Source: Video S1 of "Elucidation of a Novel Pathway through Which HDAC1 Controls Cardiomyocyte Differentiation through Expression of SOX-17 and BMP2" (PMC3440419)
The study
The authors make mouse embryonic stem (ES) cells with a stable shRNA knock-down of HDAC1, let these and wild-type cells differentiate as embryoid bodies (hanging drops for 2 days, then plated on gelatin-coated dishes), and test what HDAC1 does in differentiation towards heart muscle cells.

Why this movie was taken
It is the wild-type half of a pair; Video S2 shows the knock-down. By caption and file order it shows embryoid bodies from unmodified C57BL/6J mouse ES cells; no label in the frames confirms this. Single panel, greyscale transmitted-light view, with no fluorescent marker described. The fine line pattern and grey strip at the top suggest it was filmed from a monitor, so shifts of the whole picture may come from the camera. Day of differentiation, frame interval, playback speed and scale are not given for this movie; no clock or scale bar is visible.

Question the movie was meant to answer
Is there any spontaneous contraction in this culture and, if so, where and with what rhythm?

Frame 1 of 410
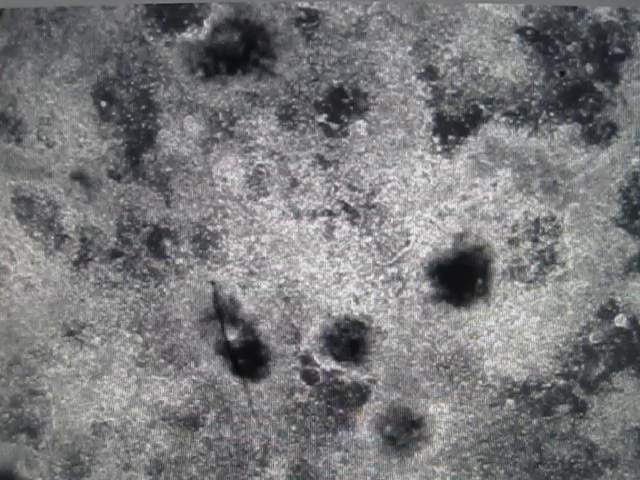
This culture probably holds wild-type mouse embryonic stem cells that aggregated into embryoid bodies, attached to gelatin and spread as they differentiated. The cells now form a nearly continuous, granular outgrowth, so the embryoid bodies are well past attachment. Dense patches are probably thickened, multilayered tissue that blocks transmitted light. The most compact, blurred masses seem to lie above the focal plane and could be embryoid body cores, raised clumps or loosely attached dead aggregates. Without markers, I cannot tell cardiomyocytes from neighbouring cell types by shape.

In embryoid bodies generally, some mesodermal cells become cardiomyocytes. Immature ones depolarise spontaneously; calcium entry and release from internal stores activate the sarcomeres, and gap junctions spread excitation so that a patch beats together, tugging passively on its neighbours. HDAC1 removes acetyl groups from histones and helps silence genes, so it could influence whether cells leave pluripotency and enter the cardiac programme. This culture gives the baseline for the knock-down.

A single frame shows tissue architecture but cannot show whether anything beats. Contraction should appear as local, repeated shortening and recoil against still surroundings, whereas camera movement would shift the whole field together.

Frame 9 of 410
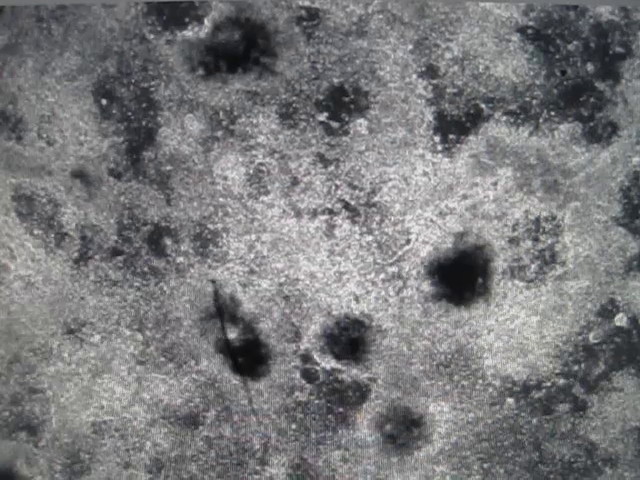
The outgrowth is already contracting, though weakly, and in the pale, thin sheet rather than in the dense masses. The broad pale patch beyond the elongated dark mass starts partly shortened, and its edges move back outward over the first few frames, as cardiomyocytes relaxing after a twitch would do. At the same time the sheet below the mottled patch, beside the densest mass, draws in toward its own centre, and a neighbouring patch of the same sheet peaks a few frames later. By frame 9 the first of these two has relaxed and the second is still recoiling.

Each patch converges on its own centre, which whole-picture movement cannot produce, although the picture shifts a good deal in these frames and makes these movements harder to see. The compact mass in the lower centre, the small round bodies and the cleft keep their spacing.

Without a marker the cells are only probably cardiomyocytes: calcium release would drive their shortening, and calcium uptake into stores their relaxation. One relaxation and two brief shortenings do not yet give a rhythm.

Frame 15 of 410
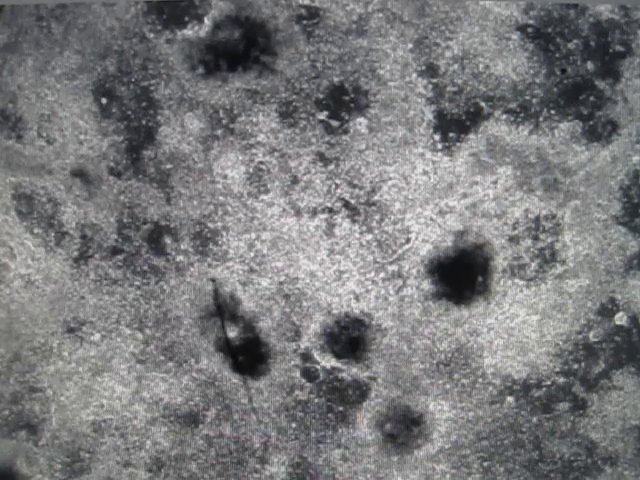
The whole outgrowth is now mechanically at rest. The last patch to shorten, in the sheet beside the densest mass, finishes recoiling by about frame 11, and after that none of the tissue draws in toward a centre. The broad pale patch beyond the elongated dark mass stays at its relaxed length. The densest mass, the smaller mass by the cleft and the sheet between them also keep their outlines and spacing.

A silent stretch after earlier twitches fits the diastolic pause of beating cardiomyocytes: calcium has probably been pumped back into stores, sarcomeres are relaxed, and pacemaking cells drift back towards threshold. That all patches are quiet together for a few frames need not mean they share a pacemaker, because pauses of separate sites can overlap. No interval between beats can be measured yet.

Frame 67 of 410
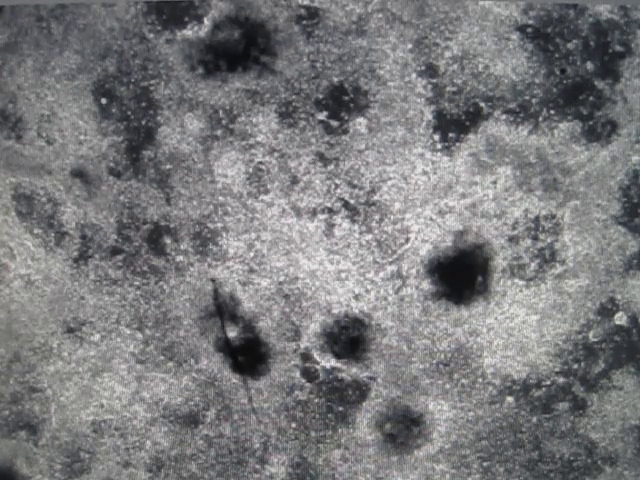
Several patches of the thin sheet now beat one after another, so the culture holds more than one contractile focus. Tissue just above the densest mass shortens first, near frames 21 and 59. The central sheet above the smaller mass follows about four frames later, and a patch at the far end of that sheet two to three frames after that. Both times the order is the same, as it would be if excitation passed from a leading site through gap junctions with a delay at each step. At frame 67 the central patch is at peak shortening and the far patch nearly so.

Other patches beat once each, at about frames 31 to 47: two near the outgrowth's far edge, others on either side of the mottled patch, and the broad pale patch beyond the elongated dark mass. Opposite sides of the broad and central patches approach by only 1–2% of their separation, rising within a few frames and recoiling more slowly, a typical twitch shape.

The two beats of the central chain are 38 to 39 frames apart, roughly 1.3 seconds if the movie runs at 30 frames per second. The dense masses, the cleft and the small dense patch in the upper centre do not beat.

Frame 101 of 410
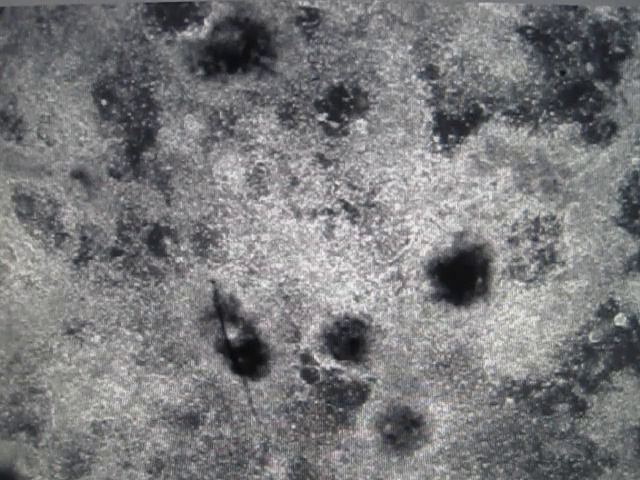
Each beating patch now fires again, and the intervals show that they do not share one pacemaker. The tissue above the densest mass starts a beat near frame 97, 38 frames after its last. The two edge patches repeat after 42 to 43 frames. The patches around the mottled area repeat after 47, and the broad pale patch beyond the elongated dark mass after 48. Within each group the order holds: one edge patch leads the other by about eight frames, and the sheet on one side of the mottled patch leads the other side by about six.

Fixed order inside a group and different intervals between groups suggest that cardiomyocytes are electrically coupled within a group and poorly coupled between groups. At frame 101 the tissue above the densest mass is shortened, the central sheet is just beginning to follow, and the broad pale patch is finishing its relaxation.

The densest mass, the smaller mass and the tissue around the cleft stay passive and shift only with the whole picture. They are probably non-cardiac, or too thick and poorly coupled to be moved.

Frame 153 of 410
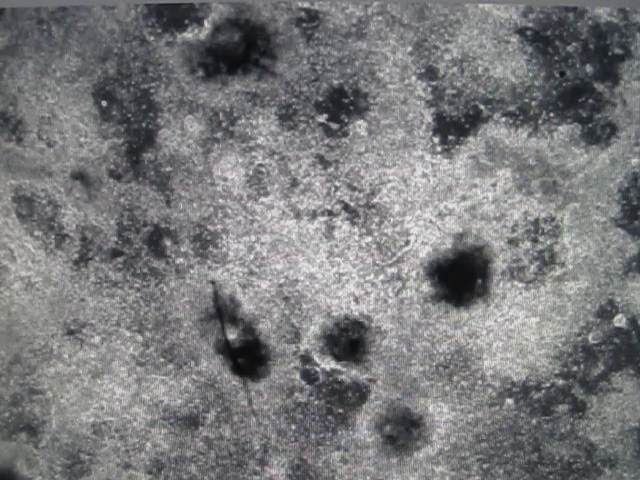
Beating continues at every focus, and the central chain keeps its pace. The central sheet shortens near frames 102 and 141 and the far patch two frames after each. The tissue above the densest mass leads the second of these beats from frame 137. One site starting each time, with the others following at a nearly constant lag, makes a coupled strand of cardiomyocytes more likely than three independent pacemakers that happen to agree.

The edge pair beats at about frames 114 and 121, the patches around the mottled area between 128 and 137, and the broad pale patch from 144. At frame 153 that broad patch is completing its recoil. Its beat came 52 frames after the last, clearly slower than the 39 of the central chain, so the two regions keep separate time although they belong to one continuous culture.

The densest mass, the round bodies at the cleft and the small dense patch in the upper centre keep their spacing. Their stillness cannot be blamed on movement too small to see here, since neighbouring sheet moves measurably.

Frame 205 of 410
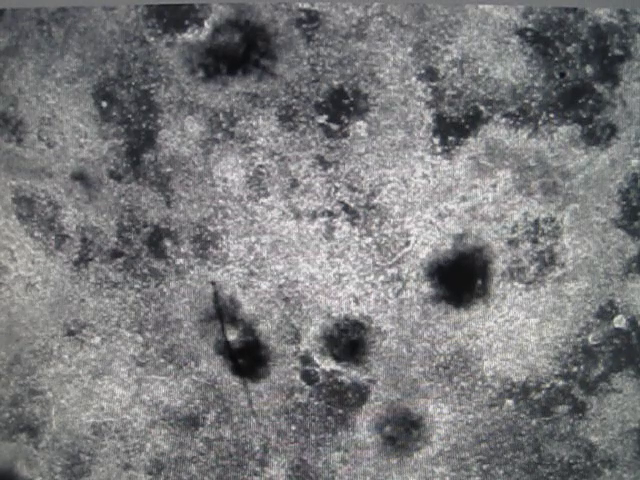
Two groups of cells now happen to beat almost together, which shows how independent they are. The first patch by the mottled area starts near frame 174 and the tissue above the densest mass at 175. In the two preceding rounds the mottled patch started 12 and then 9 frames earlier than the tissue above the densest mass. The two are sliding past each other rather than locking, as pacemakers with different intrinsic intervals and little coupling would do.

Within the central chain the order is unchanged: the central sheet follows at frame 180 and the far patch at 182. The edge pair beats twice at its leading site, near frames 157 and 198, and its second patch is shortened at frame 205. The broad pale patch twitches once, from about frame 194.

Half the movie has passed with no missed beat at any of these foci. Such regularity fits spontaneous diastolic depolarisation paced by membrane currents and calcium release, which the movie itself cannot show. The densest mass remains still.

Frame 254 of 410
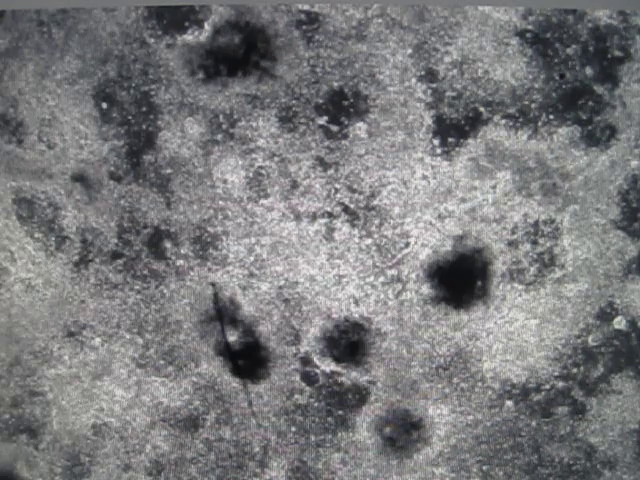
The same foci each beat once more, and the phase between groups keeps drifting. The tissue above the densest mass starts near frame 213, and the central sheet and far patch follow at 218 and 220. The leading patch by the mottled area now starts at 218, five frames after the tissue above the densest mass, where the two had nearly coincided in the previous round. The edge pair follows near frames 239 and 246. The broad pale patch twitches from 249 and is relaxing, but still mostly shortened, at frame 254.

Each twitch lasts about six to eight frames at half its height, about a quarter of a second if the movie runs at 30 frames per second. That is a plausible length for an immature cardiomyocyte contraction, so the playback is probably close to real time.

The densest mass, the smaller mass by the cleft and the rounded mass below them show only the shared displacement of the whole picture. Contraction is therefore confined to the thin, spread sheet, where cells are probably well attached and free to shorten.

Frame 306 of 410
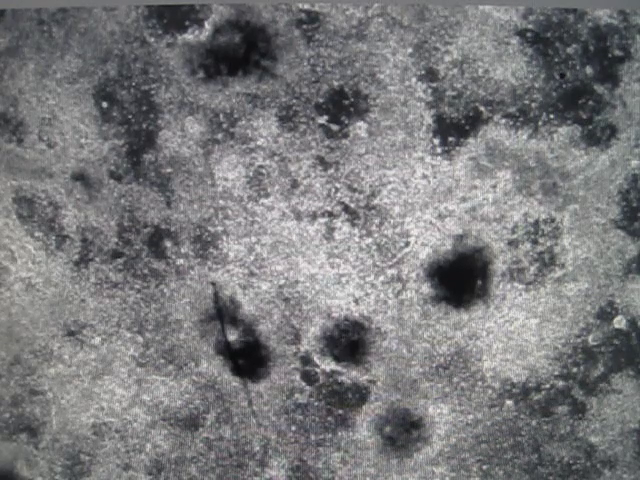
The central chain beats twice, and its three patches slow down together. The tissue above the densest mass starts near frames 256 and 297, the central sheet at 259 and 300, and the far patch at 261 and 303. Intervals that had been about 38 to 39 frames are now 41 to 43 at all three sites. A shared change in pace is strong evidence that one pacemaking site drives the chain, since independent sites would wander separately.

The broad pale patch twitches from about frame 298, so it and the central sheet shorten at nearly the same time. Each still draws in toward its own centre, and the broad patch keeps its longer interval of 49 frames. The overlap is a coincidence of phase rather than a spread of excitation. The patches by the mottled area and the edge pair also beat once each, and the leading mottled patch begins another beat as the interval ends.

At frame 306 the far patch is at peak shortening and the central sheet is starting to relax. The tissue around the cleft does not draw together.

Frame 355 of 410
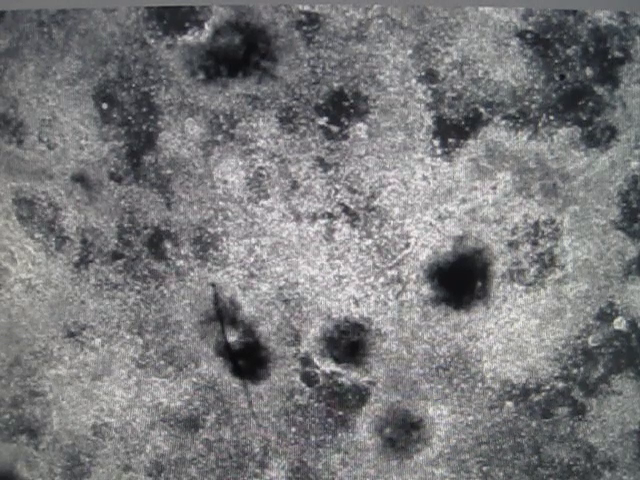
The broad pale patch beyond the elongated dark mass is contracting at frame 355, with its margins drawn in from all sides toward one centre. It began near frame 351, 53 frames after its previous beat, so it remains the slowest focus. Inward movement around a whole patch means that cells across it shorten within a few frames of each other, as cardiomyocytes joined by gap junctions would.

Before this the edge pair beat near frames 323 and 329, and the central chain near 335, 340 and 342 in its usual order. The first two patches by the mottled area beat at about 347 and 355, the second still shortening as the interval ends.

The cleft between the smaller mass and the tissue below it looks slightly different in contrast, but its two borders keep their separation once whole-picture movement is allowed for. It is therefore not a contraction site. The line pattern of the filmed screen passing over this bright gap probably explains the difference.

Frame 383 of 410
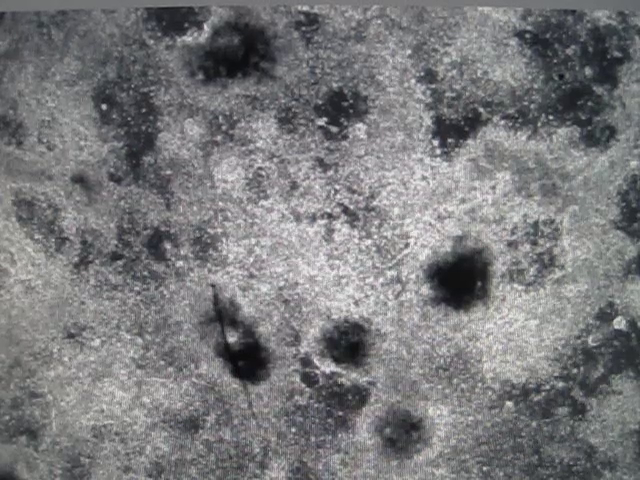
The central chain has just completed another beat and the contraction is now at its far end. The tissue above the densest mass started near frame 372 and has relaxed by frame 383. The central sheet started at 377 and is about halfway back, while the far patch, which started at 379, is at peak shortening. One frame thus captures relaxation following contraction along the strand, as expected when excitation reaches each patch in turn.

The edge pair also beat, near frames 367 and 372. Its second patch started with the tissue above the densest mass this time, although in earlier rounds the two were many frames apart, so this is again phase drift between separate pacemakers.

The tissue beside the cleft and the round bodies there keep their spacing, and small differences in their outlines are no larger than those of the still densest mass. The broad pale patch finished relaxing early in this interval and then stayed at rest.

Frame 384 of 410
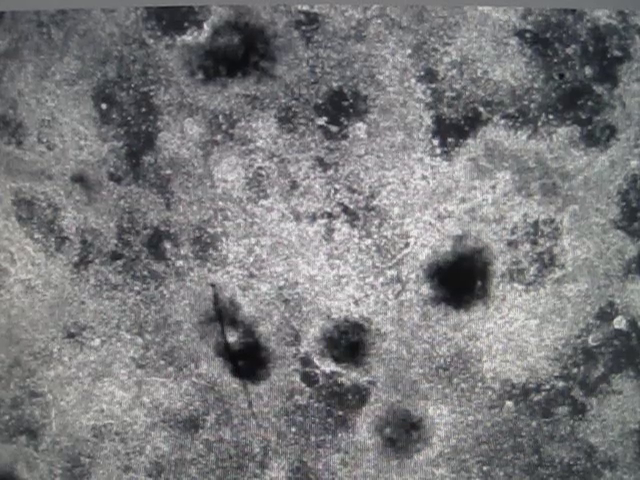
Over this single frame the far patch of the central sheet passes its peak and starts to relax, while the central patch continues its recoil. Both changes are a small fraction of one twitch and hard to see by eye, but they continue the sequence already under way, so they are probably real rather than jitter. Relaxation of this kind would follow calcium removal into stores and out of the cell.

The broad pale patch, the edge pair and the patches by the mottled area are all at rest between beats. The densest mass, its lobed edge and the tissue below the cleft do not change beyond the wobble of the whole picture. One frame adds nothing to the rhythm.

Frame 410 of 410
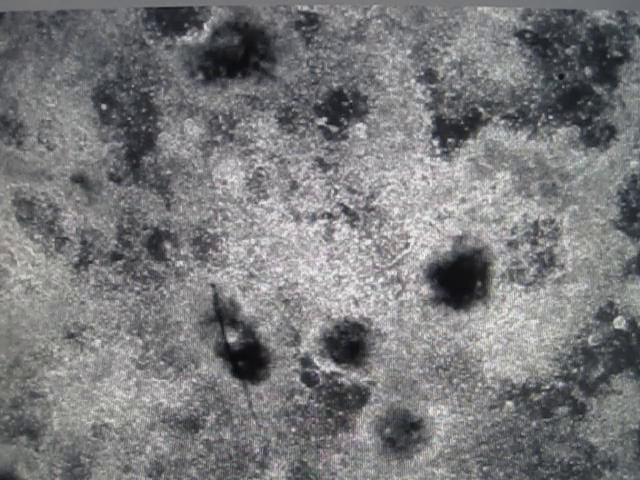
The movie ends in the middle of a beat. The broad pale patch beyond the elongated dark mass starts to shorten near frame 406, 55 frames after its last beat, and is still drawn in at frame 410. Its intervals have varied from 48 to 55 frames, mostly longer later on. That could be ordinary beat-to-beat variation or a slight slowing, and the stretch is too short to tell.

Shortly before, the patches around the mottled area beat in their fixed order, at about frames 392, 400 and 403. The central chain and the edge pair finish relaxing early in the interval and then rest. With a usual interval of 37 to 43 frames, the central chain would not yet be expected to finish another beat cycle.

The cleft, the tissue below it and the large masses keep their shape and spacing to the end. They are neighbours of beating tissue but not beating themselves. The sheet around them is thin enough to deform visibly, while the dense masses are either non-contractile or too stiff to be moved.

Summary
This culture, probably wild-type embryoid bodies spread on gelatin, beats throughout the movie at several sites in its thin, pale sheet. Nine patches in four groups each draw in toward their own centre and recoil, again and again. Opposite sides of the patches measured approach by only 1–2% of their separation, so the beats are easy to miss by eye in a picture that also drifts. In such cultures generally, spontaneously depolarising cardiomyocytes admit calcium, shorten their sarcomeres and pass excitation through gap junctions.

The central chain runs from the tissue above the densest mass, through the central sheet, to a patch at its far end, always in that order. A broad pale patch beyond the elongated dark mass beats as one unit. Two patches near the far edge of the outgrowth form a pair, and three around the mottled patch form another group. The densest mass, the smaller mass, the tissue around the cleft and the small dense patch in the upper centre do not beat.

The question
Yes, there is spontaneous contraction, it is regular, and it has more than one rhythm. The central chain beats ten times with a mean interval of 39 frames. The edge pair beats about every 42 frames, the group around the mottled patch about every 44, and the broad pale patch about every 52. Each twitch lasts about six to eight frames at half height. Recording speed is not given. At an assumed 30 frames per second these would be about 46, 43, 41 and 35 beats per minute, close to the 43 beats per minute reported for purified mouse ES-cell-derived cardiomyocytes (PMC4575154).

The groups slide past each other in phase, so no single pacemaker drives the culture. In the knock-down movie (Video S2) the same kind of tracking finds no comparable regular beat over its 172 frames, although that tissue is darker and the recording shorter. One field of each cannot by itself show that HDAC1 causes the difference, nor can the movie prove that the moving cells are cardiomyocytes.

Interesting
First, the central chain has a leader. The central sheet follows the tissue above the densest mass by about four frames, and the far patch follows by two more. The intervals of all three lengthen and shorten together. I am fairly sure they are coupled. Whether the leader is the pacemaker is less certain, because these are mechanical onsets, and calcium or voltage imaging could test it. Cutting the bridge or blocking gap junctions should let the followers drift.

Second, neighbouring groups stay unsynchronised for the whole movie. Non-cardiac cells between them may block conduction, or connexins may be scarce there. I am confident of the independence but not of its cause. Connexin 43 and troponin T staining across the gaps would separate these explanations.

Third, the dense masses are still beside beating sheet. They may be non-cardiac cores, dead aggregates or tissue too stiff to deform. Viability dyes, troponin staining and electrical pacing would distinguish these.

Fourth, the effect of losing HDAC1 may depend on how and when it is lost. In another study HDAC1-deficient ES cells still beat, and began on day 10 rather than days 12–15 (PMC6121517). Following many knock-down embryoid bodies daily would show whether beating is absent or only shifted in time.

